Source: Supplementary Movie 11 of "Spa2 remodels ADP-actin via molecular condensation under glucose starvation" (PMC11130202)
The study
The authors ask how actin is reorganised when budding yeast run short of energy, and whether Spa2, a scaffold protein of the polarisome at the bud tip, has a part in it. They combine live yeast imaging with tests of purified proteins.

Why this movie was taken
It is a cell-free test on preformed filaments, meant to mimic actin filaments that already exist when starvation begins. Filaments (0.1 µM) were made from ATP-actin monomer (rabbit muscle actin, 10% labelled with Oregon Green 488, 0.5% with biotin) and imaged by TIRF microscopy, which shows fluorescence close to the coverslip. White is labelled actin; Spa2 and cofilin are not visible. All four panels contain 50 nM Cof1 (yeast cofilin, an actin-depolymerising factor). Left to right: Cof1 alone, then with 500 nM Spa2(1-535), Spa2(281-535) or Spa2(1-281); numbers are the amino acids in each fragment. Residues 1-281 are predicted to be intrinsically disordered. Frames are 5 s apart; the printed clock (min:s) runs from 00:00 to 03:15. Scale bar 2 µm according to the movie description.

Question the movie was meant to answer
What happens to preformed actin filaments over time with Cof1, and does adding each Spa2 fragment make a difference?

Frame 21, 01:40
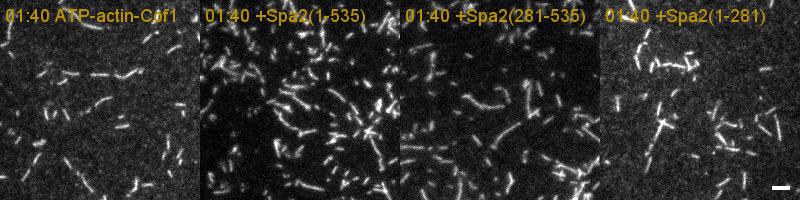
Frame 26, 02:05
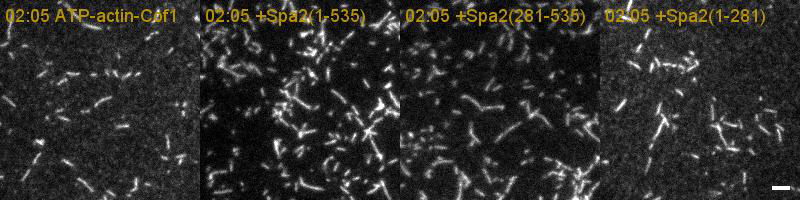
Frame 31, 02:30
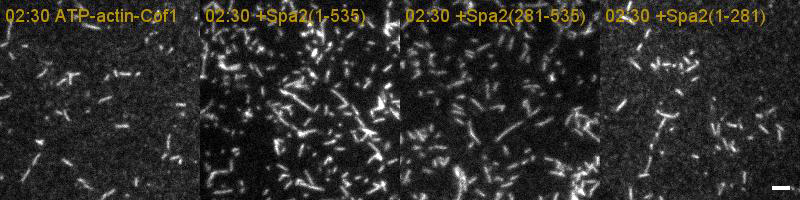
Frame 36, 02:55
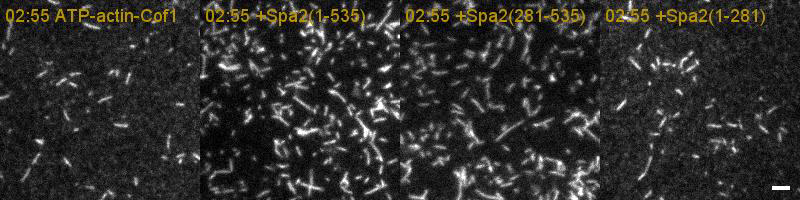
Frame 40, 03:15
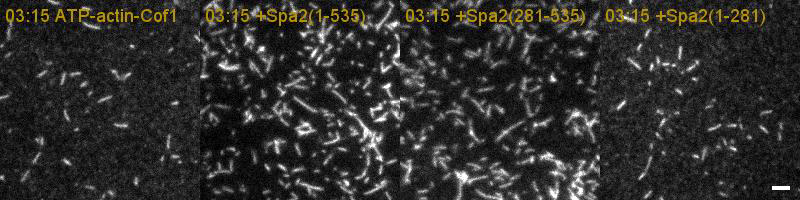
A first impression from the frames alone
Filament at the surface increases while Cof1 is still cutting, and residues 281-535 suffice. Seen: short pieces appear in bare areas and filament signal climbs steadily (notes: about 1.15 times its start at 01:40, 1.5 at 02:30, 1.8 at 03:15). Cof1 alone and Spa2(1-281) decline. Label fading would make the real gain larger. The rise begins after severing spreads. Inference: residues 281-535 capture pre-cut pieces from solution, perhaps because cutting supplies many mobile ends or cofilin-bearing fragments. Nucleation or regrowth is the rival. Spa2 could also coat the glass and act as an adhesive, without linking filaments to each other.

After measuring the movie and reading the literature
Actin pieces pile up despite the cutting protein
When a cutting protein chops up actin filaments, adding the yeast protein piece Spa2(281-535) makes the filament on the glass in this one field about double instead of shrink; the new pieces look somewhat more like cut fragments landing there than like newly grown filaments, the authors' reading, but the movie cannot prove either.

Cofilin cuts actin filaments, and on a coverslip the usual outcome is loss. In this movie 2 of 2 fields without residues 281-535 behave so: filament area ends at 0.41 (Cof1) and 0.45 (Spa2(1-281)) of its start. Both fields with those residues rise: Spa2(281-535) to 2.06, Spa2(1-535) to 1.33 after a dip. In the 281-535 field the gain lies where there was no actin at first, while initially occupied pixels stay level. Sites occupied throughout brighten about 13%, too little for an instrument explanation, and give no sign that fading hides a larger rise.

That much is seen, and it is in the paper, which plots it over 34-36 fields per condition. The cause is untested here. The authors read it as nucleation and growth of ADP-actin released by Cof1.

The tests that would decide are absent: two-colour pre-cut fragments, labelled monomer, visible Spa2, a documented wash. My growth measurement failed its positive control. What remains is indirect.

Against nucleation: actin is stated as 0.1 uM, while the critical concentration is about 0.67 uM with or without Spa2(281-535) (Supplementary Fig. 4k). The rebuttal's local 1.4 uM requires all visible filament to become monomer, yet this field never loses filament appreciably, and recycled visible filament cannot double itself.

For landing of cut pieces: arrivals per bare area at matched local cover are 4-6 times more frequent with 281-535-containing fragments (28 and 20 arrivals, against 15 and 7), but are no longer when first seen than with Cof1 alone (0.54-0.60 against 0.65 um). Some appear as full rods between frames (2 of 9 tracked examples), though others start as spots. Without cutting, Spa2 gives no build-up (Supplementary Fig. 4c), which nucleation from released monomer would also predict.

Against landing: arrivals last no longer with Spa2 (0.40-0.41 against 0.46 after four frames). Per length of filament in view the excess is only 1.9-fold, and about nil for 1-535. The severing plot says "time after flow in", so solution filaments may have been washed away. Movie 17 shows no build-up, and the paper reports no Spa2 binding to ATP-actin-derived filaments.

I put landing at about 50%, nucleation 20%, regrowth or joining 12%. Glass adhesion and filament bridging cannot be told apart. Reviewers had already raised too little monomer and unknown trapping on glass, and the Discussion leaves nucleation to be shown definitively. The nearest other paper opened, PMC4443854, shows Cof1 fragments diffusing away in a similar assay. What is added is a count favouring landing, in one field per condition.

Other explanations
A. De novo ADP-actin nucleation and growth (authors), about 20%. For: ADP-monomer binding; more filaments at 3 and 0.8 uM ADP-actin; pyrene assays; some arrivals start as spots; flow-in would remove solution filaments. Against: 0.1 uM is below the unchanged critical concentration. The rebuttal's local 1.4 uM needs all visible filament to become monomer and stay within 0.1-0.2 um, but filament signal in this panel never fell appreciably and monomer leaves such a layer in about a millisecond (inference). Recycling visible filament also cannot double it.
B. Elongation or joining of cut ends, about 12% as main cause. For: tracked pieces in 281-535 lengthen 0.029 +/- 0.018 um/frame (n=9) and one doubles in a frame. Against: tiny n, failed positive control; joining conserves mass.
C. Spa2-enhanced cutting (Reviewer 3), about 8% as main cause. Raises number, not length of filament. Supplementary Fig. 4e shows no increase for 281-535 and a small one for 1-535 (p=0.0044); Reviewer 3's reanalysis disagreed, 1.6- and 6.4-fold at 40 s.
D. Focus, gain or chosen field, about 5%. Persistent sites and Fig. 3c argue against.
E. Other supply, such as actin in the flowed-in mix, about 5%; composition is not fully stated.
Adhesion to glass and bridging to filaments cannot be separated.

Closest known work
Nearest: PMC11130202 (source, opened): same result, attributed to nucleation. What is left as new is only an arrival count and length comparison favouring landing.
PMC4443854 (passages opened): near-identical tethered TIRF severing assay; Cof1-alone fragments average 284 nm by EM, untethered ones diffuse away, cut barbed ends regrow when monomer is supplied. Differs: net loss, no protein raising surface filament.
PMC10949937 (passages opened): fascin bundles resist cofilin, methylcellulose keeps filaments near glass. Differs: protection, not gain in bare areas.
PMC4543927 (abstract only): Lamellipodin tethers VASP to filaments and promotes assembly.
PMC6838200 (abstract only): Spa2 with Aip5.
No paper on Spa2 catching cofilin fragments found in eight title/abstract searches.

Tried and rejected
Growth tracking: 2-11 tracks per panel, and Movie 12 gave about 1.5 subunits/s where the paper reports about 8, so it decides nothing. First tracker let merging objects inflate length; discarded. Longer survival with Spa2: looked for, not found. Density as the cause: local matching keeps a 4-6-fold excess, but per filament length it falls to about 1.9-fold (281-535) and 1.1-fold (1-535). Fading hiding a larger gain: not supported. Repeated frames, saturation, threshold: not the cause. Movie 17 as a repeat: no build-up, conditions differ.

